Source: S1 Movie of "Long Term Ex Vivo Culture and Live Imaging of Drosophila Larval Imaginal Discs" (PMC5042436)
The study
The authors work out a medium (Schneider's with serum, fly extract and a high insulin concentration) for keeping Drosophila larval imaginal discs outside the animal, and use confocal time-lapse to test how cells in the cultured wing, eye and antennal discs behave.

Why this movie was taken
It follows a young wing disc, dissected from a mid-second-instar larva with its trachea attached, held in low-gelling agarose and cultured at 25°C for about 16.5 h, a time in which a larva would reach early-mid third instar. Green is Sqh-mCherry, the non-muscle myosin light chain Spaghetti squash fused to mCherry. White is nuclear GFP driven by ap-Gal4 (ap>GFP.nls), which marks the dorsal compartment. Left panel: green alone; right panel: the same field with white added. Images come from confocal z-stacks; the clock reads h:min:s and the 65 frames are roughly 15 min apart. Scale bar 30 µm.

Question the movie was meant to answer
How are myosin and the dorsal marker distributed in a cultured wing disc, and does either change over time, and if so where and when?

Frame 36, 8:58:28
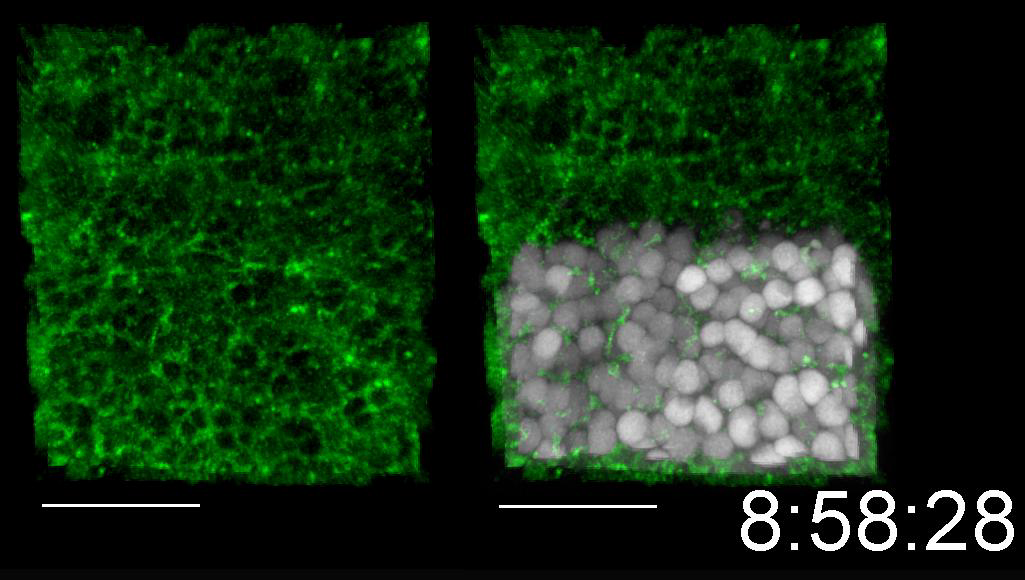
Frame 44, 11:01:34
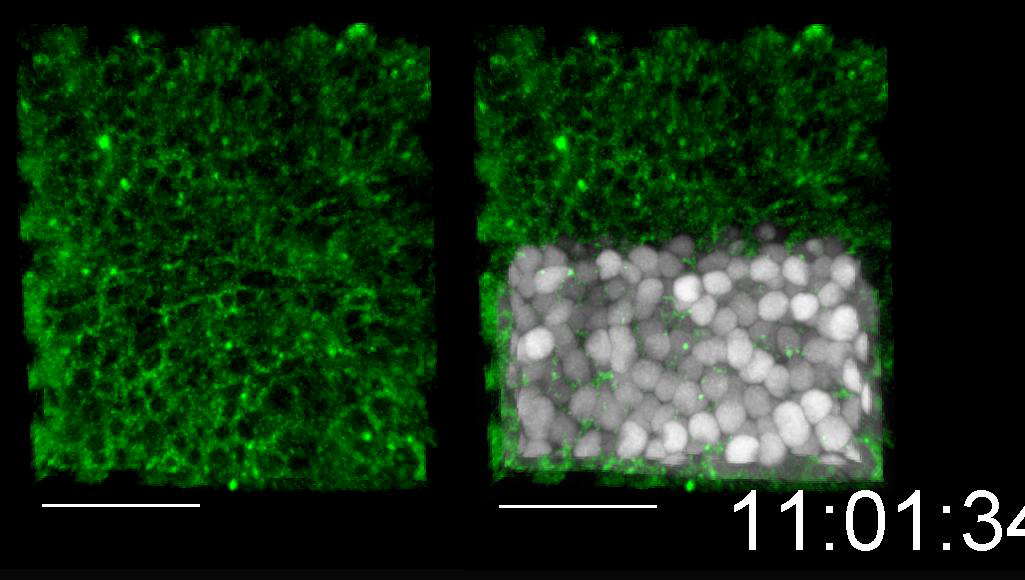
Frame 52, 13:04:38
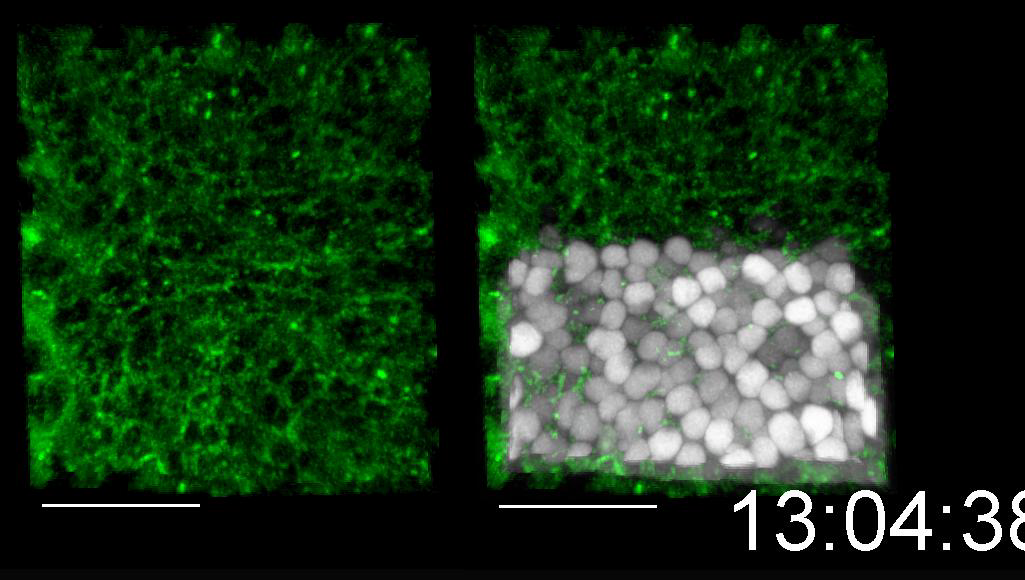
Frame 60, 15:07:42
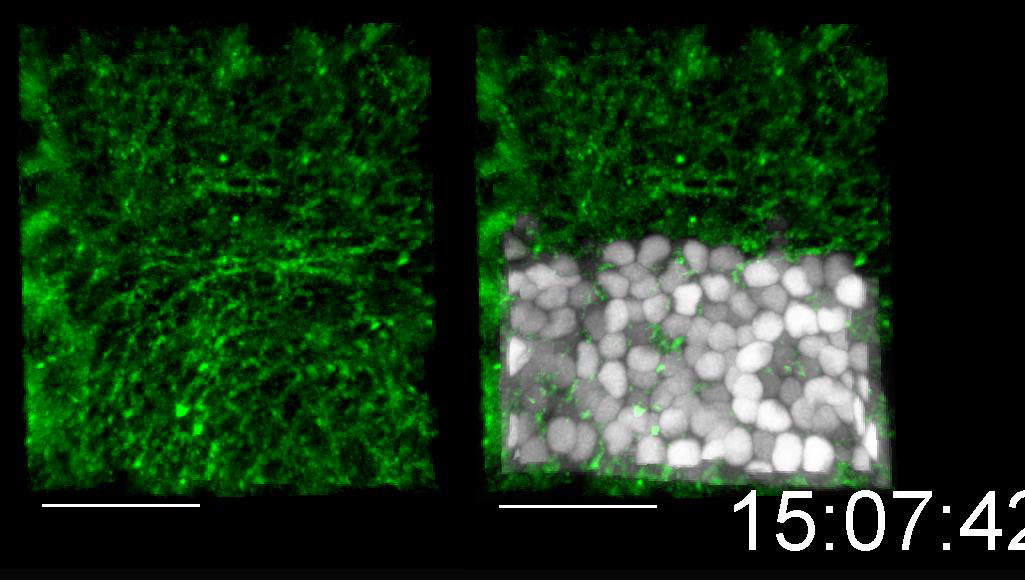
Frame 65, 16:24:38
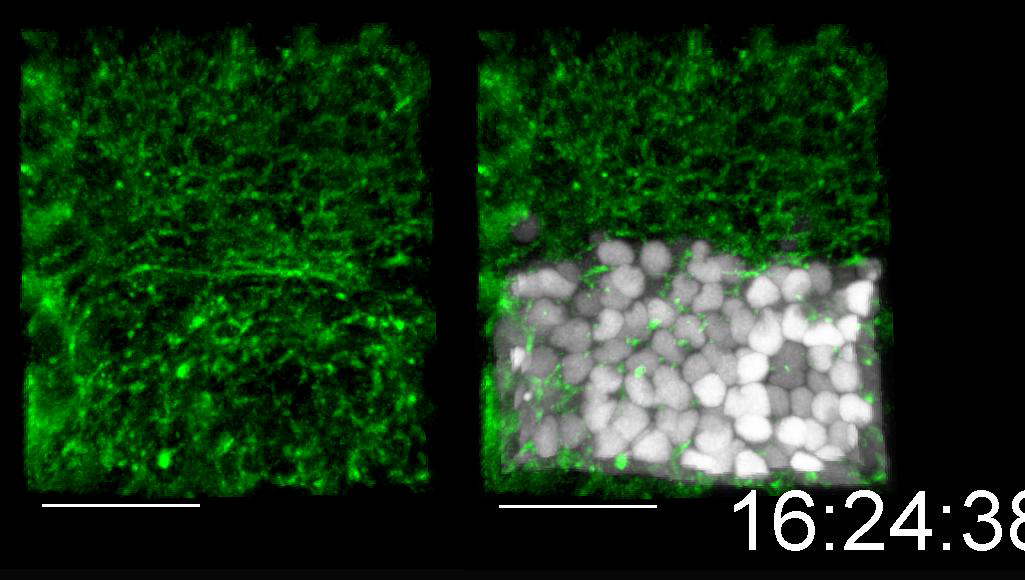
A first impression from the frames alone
Junctional myosin links into a late supracellular line beside the dorsal-ventral front, in an explant that began without one. Seen: no myosin line follows the GFP front at the start. From about 13:20 Sqh-mCherry segments join into a line. It is doubled around 15:00 and a single fine line about 44 µm long at 16:24, while overall myosin signal stays roughly level. Known: myosin and F-actin enrich at this boundary in early third instar, dependent on Notch. Inference: the explant may be assembling the boundary cable on a near-normal schedule without the larva, so the timing would be intrinsic to the disc. The doubling before merging could mean one row of cells is bordered by two contractile strands before a single interface is chosen. A change in sampled depth could still sharpen the line.

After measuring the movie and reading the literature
Boundary myosin cable forms in cultured wing disc
In one young fly wing disc kept outside the larva, a line of the motor protein myosin is clear by about 13 to 16 hours near the border between the future upper and lower wing surfaces, as the authors already report; a similar line also seems to come and go at about 8 to 10 hours, which could be a change of imaging depth.

The decisive tests - junctional myosin at fixed apical depth, Notch inhibition, laser cuts, other discs - cannot be run on this material. What follows concerns one disc in one rendered movie.

A boundary between dorsal and ventral cells divides the fly wing disc, and in early third instar its junctions load with actin and myosin, dependent on Notch. The first reader saw such a line arise late in a disc cultured from second instar and proposed that the disc keeps its own schedule.

The late line is real. In 13 of 13 frames from 53 to 65, the best continuous bright path near the ap>GFP front beats every band far from it, against 4 of the first 28 frames. Junction anisotropy climbs from 1.2 to 2.35 at the front and stays near 1 on either side; mean myosin is flat. The final stretch is 46 um.

Two details need correction. First, a line in the same band is already present at 7:41-10:15, and at frame 38 scores 1.74 against 1.79 at the end. Its 10-frame mean, 1.49, exceeds any interior far band from frame 29 on (1.22), though a band at the volume edge reached 1.46. It then fades for about an hour and a half. During the fade the line zone dims while tissue above it on the left brightens, so a tilt or depth change is the likelier cause, although sharpness does not drop. Second, doubling is poorly supported: a second strand exceeds chance in 10 of 37 frames, in no order, and the in vivo disc at 76 h in Fig 3A also has parallel strands.

The simplest explanation is the known boundary cable, and the source paper says so. Its text, the Fig 3A arrow and the movie legend report the cable at about 16 h, compare it with discs grown in the larva, call the timing comparable, and infer that the moulting hormone pulse is not needed. The reader's main observation and inference are in print. 'Intrinsic' is untested: trachea, serum and high insulin are present, and earlier exposure is unknown. Divisions almost stop after 12 h in cultured older discs, a further untested influence on the line.

What remains is the interval between 6:24 and 16:24, which Fig 3A skips; a later paper notes that the window at this boundary was never fixed by live imaging. Reprojection of the authors' four discs at fixed depth would decide whether the early line is real. No other movie shows myosin in a wing disc. I rate the finding ordinary and already reported.

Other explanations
(1) Depth or tilt change sharpens, hides and re-reveals a line: about 15% for the late line, about 60% for the fade at frames 42-48. For: the line zone dims in the fade while tissue above left brightens; frame-to-frame correlation is 0.44-0.47 at 40-43 against mostly 0.5-0.6 before. Against: sharpness in and around the line zone does not fall in the fade; late anisotropy is confined to the front.
(2) General stretch or flattening along the anterior-posterior axis: about 10%. For: weaker parallel streaks appear late on both sides. Against: 2.35 at the front v 1.1-1.2 elsewhere.
(3) Path selection on noise: under 3% for the late line (13 of 13 frames).
(4) Early episode is a chance cell row or the edge of large cells beneath it: about 30%. For: large dark outlines lie directly under the right half in frames 33-41; an edge band reaches 1.46 over 10 frames. Against: no interior far band from frame 29 on exceeds 1.22; it spans 48 um at frame 38.
(5) One cell row bordered by two strands, then resolved to one: about 10%; intermittent, unordered.
(6) Local arrest of division lets the line straighten: not tested; divisions in cultured mid-L3 wing discs are nearly absent after 12 h (Fig 2C), so loss of disturbance by division could contribute.

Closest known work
Nearest: PMC5042436 (source, opened): same cable, movie and timing argument; what is left is the time course between 6:24 and 16:24, including a possible early line.
PMC4995041 (opened, passages): F-actin and Myosin II transiently elevated at DV junctions in early to mid third instar, requiring Notch; tension raised. Same structure; no cable assembly movie in the passages read.
PMC10022687 (opened, passages): says myosin at the wing DV boundary accumulates only around boundary formation and that earlier studies lacked live imaging to fix the window; its own live transient is at the pupal abdominal AP boundary. Same kind, different boundary.
PMC3182857 (opened, passages): model of a DV organiser about two cells wide with an actomyosin cable; no assembly imaging.
PMC3473014 (opened, passages): discs imaged inside larvae; smooth DV boundary only in third instar; no myosin cable result in the passages read.
PMC3581558 (opened, passages): myosin at boundaries; different question.
Major & Irvine 2005/2006 and Aliee 2012 known only as cited there, not opened.

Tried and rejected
Clean onset at 13:20: rejected (earlier line peaks at frame 38; late one rising by frame 49). Ordered doubling then merging: not supported. Whole-field defocus as cause of the fade: sharpness does not fall, but local tilt stays open and gains support from regional brightness. On/flank ratio as proof: too weak. S5 as a repeat: different organ, display brightness jumps between sampled frames 30 and 60. S2: no myosin.

